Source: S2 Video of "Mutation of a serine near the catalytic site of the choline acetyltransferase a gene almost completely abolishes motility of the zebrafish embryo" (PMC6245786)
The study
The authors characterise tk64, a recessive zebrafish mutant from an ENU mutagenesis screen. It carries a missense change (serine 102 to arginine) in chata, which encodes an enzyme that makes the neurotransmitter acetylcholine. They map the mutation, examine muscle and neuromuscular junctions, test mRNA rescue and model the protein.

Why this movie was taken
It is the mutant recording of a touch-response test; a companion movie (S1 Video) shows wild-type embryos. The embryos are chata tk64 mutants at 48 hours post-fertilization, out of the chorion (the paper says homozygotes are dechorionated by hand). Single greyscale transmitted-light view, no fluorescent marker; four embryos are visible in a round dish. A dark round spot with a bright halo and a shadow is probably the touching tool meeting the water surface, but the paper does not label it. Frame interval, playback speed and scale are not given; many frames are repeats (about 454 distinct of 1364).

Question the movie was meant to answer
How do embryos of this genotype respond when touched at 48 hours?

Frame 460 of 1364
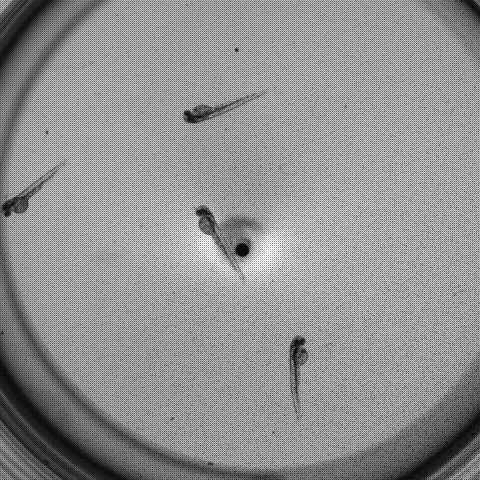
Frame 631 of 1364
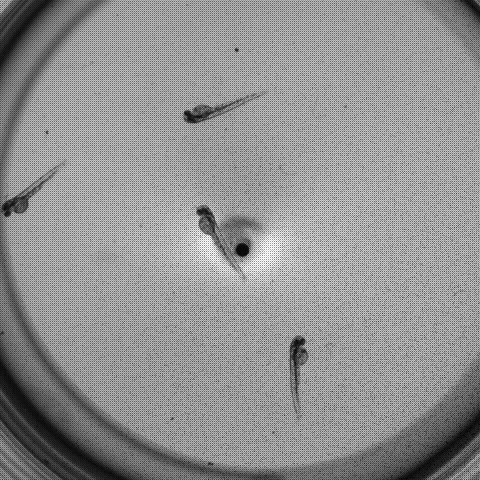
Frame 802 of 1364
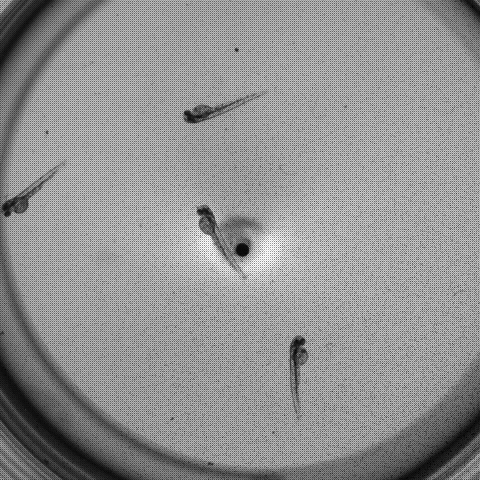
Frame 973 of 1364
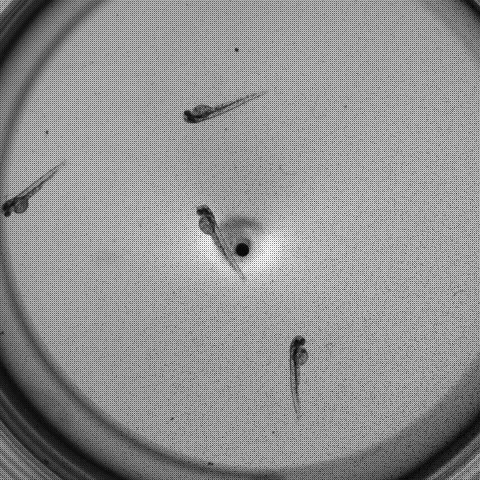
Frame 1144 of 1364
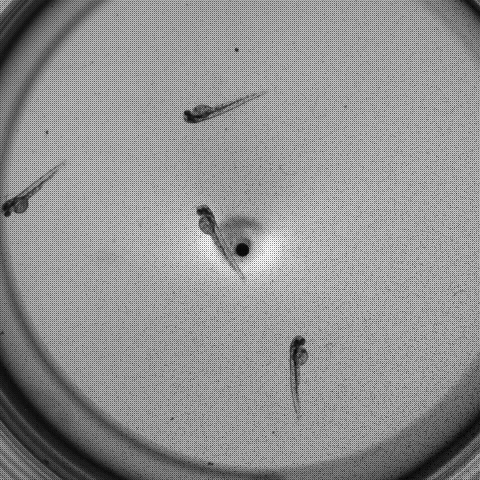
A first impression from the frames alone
A faint rhythmic flexion bout in an embryo that shows no escape. Seen: frame-by-frame notes record about twenty small cyclic bows, with the tail tip moving only about 1% of body length. The tool and the three untouched embryos are steady. The contact sheets are too coarse to show single cycles, but they do show the slightly bowed posture in the middle of the movie and the straighter posture at the end. Inference: the spinal motor circuit runs and muscle shortens a trace, so transmission is probably severely reduced rather than absent. By eye this embryo would be scored as immotile. This would suggest that the S102R enzyme, maternal product or another source leaves some usable acetylcholine at 48 hours.

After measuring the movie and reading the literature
Touched mutant fish makes tiny repeated bends
One touched zebrafish embryo with a defective acetylcholine-making enzyme, described only as twitching, made about nineteen tiny one-sided body bends in a row, at roughly the pace of normal swimming but about sixty times smaller.

This rests on one touched mutant embryo in one movie, with no nerve recording or nicotinic block. Two tests limited the reading: the bends never pass to the other side of the rest posture, and the rhythm is not tightly matched to wild type.

What is seen is clear. The embryo looks nearly still, yet its trunk snaps into a slight bow at file frame 529, flexes about 19 times, and relaxes just after frame 1200. Each flexion moves the tail tip about half a pixel, 0.6% of body length, a bend of roughly 1.7 degrees. Mid-trunk and tail move in antiphase, so the body bends rather than rocks. The signal is about twelve times that of three untouched siblings, is absent in static specks and in an untouched embryo of the wild-type movie, and shows in raw kymographs.

The tool is the main artefact to exclude, because it rings slightly after stopping. Late in the bout the two are statistically coupled (R2 0.40, null 95% 0.21), so they probably touch. But the embryo then moves sixteen times more than the tool, and moved least when the tool shook most. The embryo nudging the tool fits better than the reverse.

The one touched wild-type embryo swims with a steady cycle of 34.6 frames and bends of roughly 110 degrees. The mutant averages 34.9 but starts faster (28.9) and ends slower (40.9); only 5 of 16 intervals fall within the wild-type range. Similar tool speed in both files suggests one time base, although the tool's stepping periods differ somewhat. A fair statement is that the rhythm lies in the swimming range while the force is about sixty times too small. Whether it is weak swimming or one-sided pulsing is open.

The paper already reports twitching, very small tail bends, residual motility and residual synaptic activity from an altered enzyme. Its Methods give no touch-test details, and Figs 1, 3 and 5 plot no movement. The rhythm and bout length were not found there. Normal timing with tiny amplitude is known from the dusp27 muscle mutant, and bends of about 2 degrees at two days from altered slow-muscle receptors. This is a new case of a known kind. One detail of interest is that bow size rises and tail swing holds, unlike twitch once, whose contractions weaken after a few bends.

The first reader's observation stands. Residual acetylcholine is likely but inferred, and its source untested; chatb was not detected in spinal cord in another study. Filming many mutants at a known frame rate, away from the tool, with and without nicotinic block, would decide it.

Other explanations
1) Tool vibration shaking a passive embryo (about 6%). For: tool and bow are coupled late in the bout (R2 0.40 against a shifted-null 95% of 0.21); frames 560-760 R2 0.66, null 95% 0.68, not distinguishable. Against: late bow is 16 times larger than tool movement, early 4.6 times, and before the bout, when the tool shook most, only 0.8 times; the embryo's period drifts while the tool's stays near 33. The embryo nudging the tool, or its pixels leaking into the tool window, fits the late coupling better.

2) One-sided rhythmic twitching rather than alternating swimming (about 50% within the neural reading). For: bow never crosses rest, no travelling wave. Against: the period is in the range of a full wild-type left-right cycle; the tool may block bends to its side.

3) Passive elastic relaxation after the push (about 2%). Against: sudden onset at 529 with the tool at rest, and bow size that grows.

4) Tracking or codec artefact (<1%). Against: seen in raw kymographs, absent in other embryos and specks.

5) Heartbeat (<2%). Against: starts, stops and bends the trunk. No heart signal could be measured.

6) Acetylcholine-independent contraction (about 10%): untested.

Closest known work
Nearest opened: PMC6245786 itself: same mutant and movie; twitch, small tail bends and residual transmission stated. Left as new: the twitch in S2 is a bout of about 19 slowing, one-sided cycles.

PMC3917250, dusp27 (passages): 'barely perceptible shiver' on touch, 'near normal timing but greatly reduced amplitude'; a muscle defect, shown for coiling frequency and startle duration, not a swim train.

PMC12646802 (passages): calcium-impermeable slow-muscle receptors, tail wagged only slightly at 2 dpf (2.0 against 53.1 deg); same scale, postsynaptic cause, tail-beat speed reduced.

PMC4408355 (passages): twitch once weakens after a few tail bends; here bow size does not fall.

PMC7029186 (passages): burst swimming at 2-3 dpf as long episodes.

PMC7501295 (passages): chatb not detected in spinal cord at 22-24 hpf or at 3-4 days.

PMC9592714 (passages): a muscle relaxant blocks fast muscle at lower dose than slow.

The original bajan paper was not found by search; known only through PMC6245786.

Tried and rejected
Wild-type-matched period: mean agrees but only 5 of 16 intervals fall in the wild-type range, so narrowed. Left-right alternation: not supported. Tool as driver: late coupling found but amplitude ratio argues against. Heartbeat as clock: no peak above background. Travelling wave: below sampling. Tail wiggles at frames 300-400: during tool motion, not interpretable. First wild-type segmentation failed, replaced. Hz: frame rate unknown.

